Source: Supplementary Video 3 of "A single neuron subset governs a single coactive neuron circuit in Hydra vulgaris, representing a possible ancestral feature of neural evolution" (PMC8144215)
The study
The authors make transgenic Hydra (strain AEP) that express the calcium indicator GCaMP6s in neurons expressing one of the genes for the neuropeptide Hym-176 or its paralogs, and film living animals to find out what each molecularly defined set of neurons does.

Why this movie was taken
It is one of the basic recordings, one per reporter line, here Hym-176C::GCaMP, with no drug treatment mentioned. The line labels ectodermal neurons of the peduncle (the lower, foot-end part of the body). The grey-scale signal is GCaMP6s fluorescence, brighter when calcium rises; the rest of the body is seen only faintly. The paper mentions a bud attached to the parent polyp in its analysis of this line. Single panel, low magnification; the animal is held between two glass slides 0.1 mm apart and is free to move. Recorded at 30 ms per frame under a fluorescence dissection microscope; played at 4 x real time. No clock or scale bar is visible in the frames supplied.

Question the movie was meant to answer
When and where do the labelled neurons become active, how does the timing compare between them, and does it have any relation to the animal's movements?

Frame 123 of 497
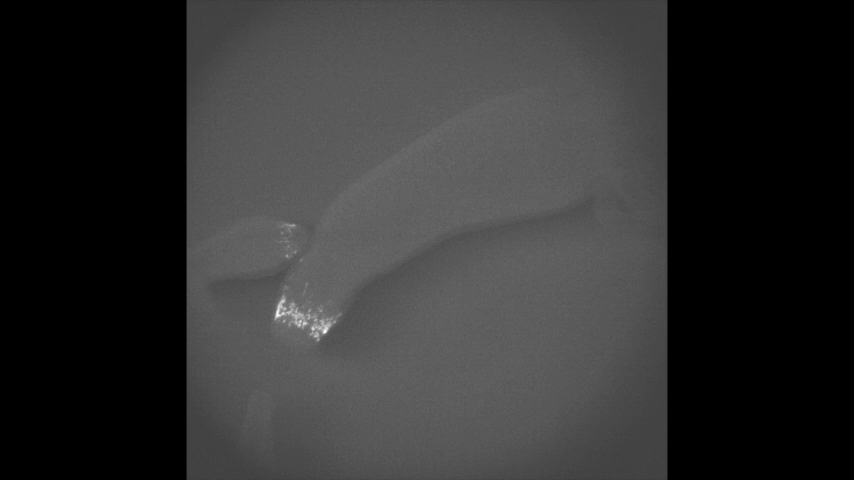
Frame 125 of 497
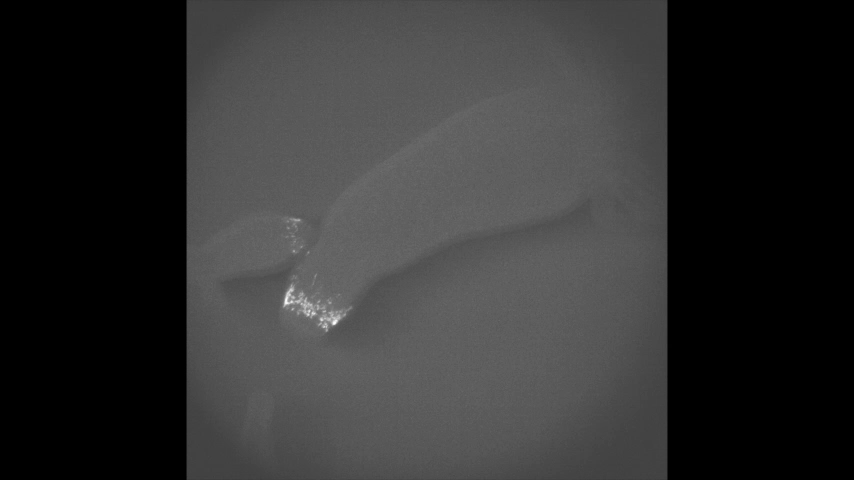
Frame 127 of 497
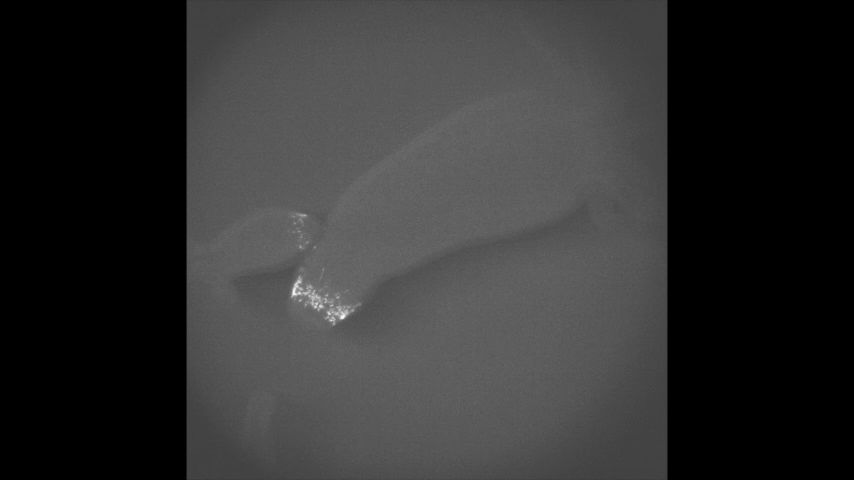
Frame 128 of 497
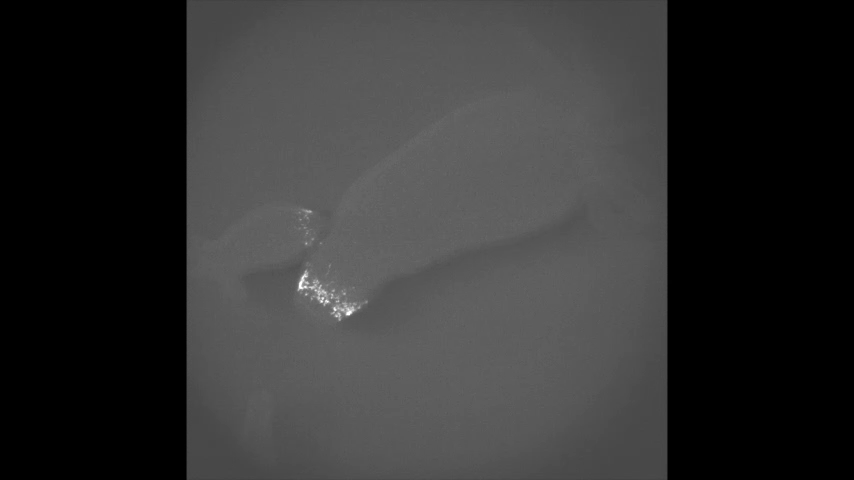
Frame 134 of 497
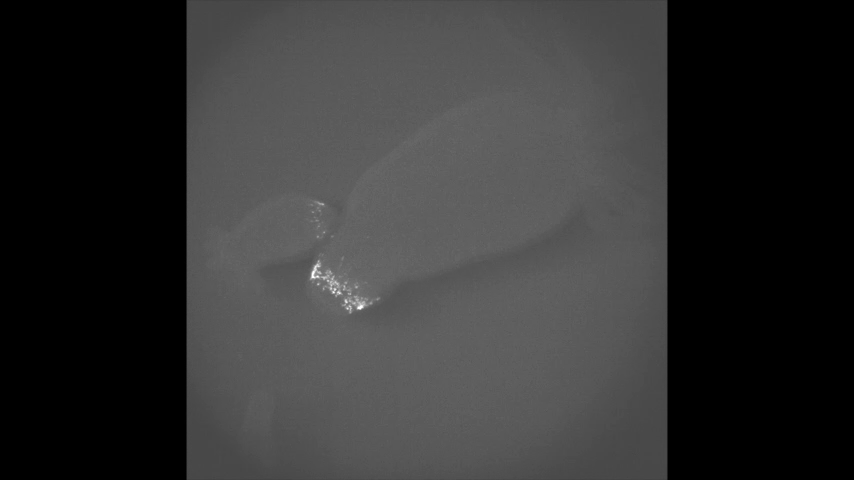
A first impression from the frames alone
Bud delays behind parent pulses grow, then a parental pulse goes unanswered, in a Wenckebach-like pattern. Set side by side, the pulse times logged in my notes show structure the notes missed. Delays from each parental pulse to the next bud pulse are about 1 (121 to 122) and 10 (141 to 151), with 155 unanswered. They are then about 3 (171 to 174) and 12 (182 to 194), with 198 unanswered. They are then about 1 (215), 2 (236), 6 (259) and 13 (292), with 355 unanswered. The stills agree with parts of this: bud puncta are weak at 298 and clearer at 312, after the parent's rise at 292. Known excitable tissues show lengthening delay and a dropped beat when conduction crosses a poorly recovering junction. During contraction, long delays or drops mostly come soon after a bud pulse, as a refractory relay would predict. Late in relaxation they occur despite long recovery, so coupling or bud excitability would also have to fall. My notes rejected only a fixed relay; a variable-delay relay remains possible. Two independent rhythms drifting past each other could give the same sequence, and the bud's pulse at 81 came before any parental pulse, so it can also fire alone.

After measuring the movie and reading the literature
Attached Hydra bud fires without its parent
In two filmed pairs, foot neurons of an attached Hydra bud pulsed partly without any pulse from the parent, so the growing delays and missed replies seen in this movie can arise from two separate rhythms and do not show a tiring relay.

What could not be done comes first: nobody drove the parent net or cut the junction, and only two parent-bud pairs could be measured. The mechanism is therefore inferred.

A late Hydra bud carries its own patch of peduncle neurons. The first reader saw its calcium pulses trail the parent's with growing delay until one parental pulse went unanswered, as in a tiring heart junction. The timing is real. I traced both nets in the main movie and in Video 8, the same recording magnified. Of 12 parental pulses, 8 are followed by a bud pulse and 4 are not, with delays running 0.09, 1.17, none; 0.36, 1.35, none; 0.09, 0.27, 0.63, 1.44, none (nominal seconds). Parental intervals match Fig. 1F after a 1.10 clock stretch.

The relay reading is not supported. A relay's delay should depend on recovery. Three parental pulses arriving after the same 2.25 s had delays of 0.09, 0.27 and 0.63 s, and 5.4 s of recovery brought no answer. The correlation is weak (rho -0.38, n 8), where three simulated relays gave -0.81 to -1.0. A bud train simply shifted and stretched gives as large a sawtooth in 55% of surrogates, so drifting rhythms suffice; but that test has little power, since simulated relays scored no higher. Smooth bud intervals also proved uninformative, because simulated relays lack doubled gaps too.

The strongest evidence is bud firing with no parental pulse: 1 of 9 bud pulses here, and 4 of 8 clear ones in Video 1 (Hym-176A line), at 247, 279, 315 and 351, after the parent's last pulse at 212. Difference images cover three of these; the parent clearly falls at 247 and is about level at the other two.

Several measurements lean the other way. Bud and parental intervals correlate (rho 0.87), the two bursts begin within about 1.3 s, and bud pulses lie slightly nearer parental ones than chance (P 0.05 to 0.11, uncorrected). One unanswered parental pulse coincides with a small rise in the bud box, probably parental cells entering it. Video 1 has one nearly doubled bud interval I cannot resolve. Weak coupling, a shared start, or a relay added to a bud pacemaker remain possible.

The source paper already says the bud's neurons fire at times different from the parent's and that its circuit is independently regulated, and plots six bud cells. PMC13690700 finds late-bud contractions becoming independent. What is left is a table of delays and one further pair: confirmation, not new biology.

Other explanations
Variable-delay relay, parent to bud, with fixed recovery: 0.03. Against: unequal delays at equal recovery (3 of 3 differ), 5 of 17 bud pulses across two pairs without a parental pulse. Grid fit left 0.95 s rms at best, in one model family.
Relay plus a separate bud pacemaker, with coupling or excitability falling late in the burst (the reader's own hedge): not simulated, not excluded, 0.05.
Weak coupling of two pacemakers, or a shared start signal: 0.12. For: interval correlation 0.87, near-joint onset, marginal nearest-pulse excess. Against: Video 1 bud continues at 32-36 frame intervals after the parent stops. Similar burst shape would also give the correlation.
Parental light leaking into the bud box: does not make the main bud pulses. Of 3 bud pulses isolated by 0.6 s, 2 (0.81, 25.47) had no parental step; the third sat on the parent's own decay and is uninformative. Of 6 parental pulses isolated by 0.6 s, 4 had no positive bud step, 2 did: 24.03 s, +0.47 (residual 0.22) and 30.87 s, +1.36 (residual 0.29). Only 2 of the 4 unanswered pulses could be tested this way: one had no step, the other is the +1.36. The difference image suggests parental cells entering the box there, but a small bud response is not strictly excluded.

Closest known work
PMC8144215 (source; opened in passages): same recording and same conclusion of bud independence. Left over: bud pulse times and delays, the relay check, and the bud in Video 1.
PMC13690700 (opened in passages), the nearest other paper: in late buds (TP6A on) bud contractions without the parent and parental contractions without the bud appear, and dependent contractions virtually disappear by TP6C. Same: late-bud independence. Differs: mostly contractions; N1 calcium in attached buds only as individual active neurons in some TP6C buds, while here the bud net gives clear pooled pulses (bud stage here not known).
PMC11452936 (opened in passages): ec5 neurons and synchrony in regeneration; no bud-parent timing in what I read.
PMC3882753, PMC7452734, PMC8324302, PMC3206948: search results only, not opened.

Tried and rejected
Dropped as evidence after rechecking: 'no doubled bud interval' (simulated relays also lack it) and the comparison of 0.29 s interval error with 0.6 s delay error (different quantities). Corrected: my earlier statement that most unanswered parental pulses had no bud step; only 2 of 4 were testable and 1 of those had a step.
Negative or inconclusive: exponential-recovery grid fit; regression on recovery and time (no better than constant); phase concentration R 0.49, n 8, P about 0.33. A net at the lower-left edge (attachment unknown) fires once near the parent's 24.03 s pulse: one event. Video 1 frames 40-86 discarded (stage moved); its small bud rise at 127 left undecided. Surrogate ranges were my choice (shifts to 2-3 s, stretch 0.93-1.07 or 0.9-1.1).

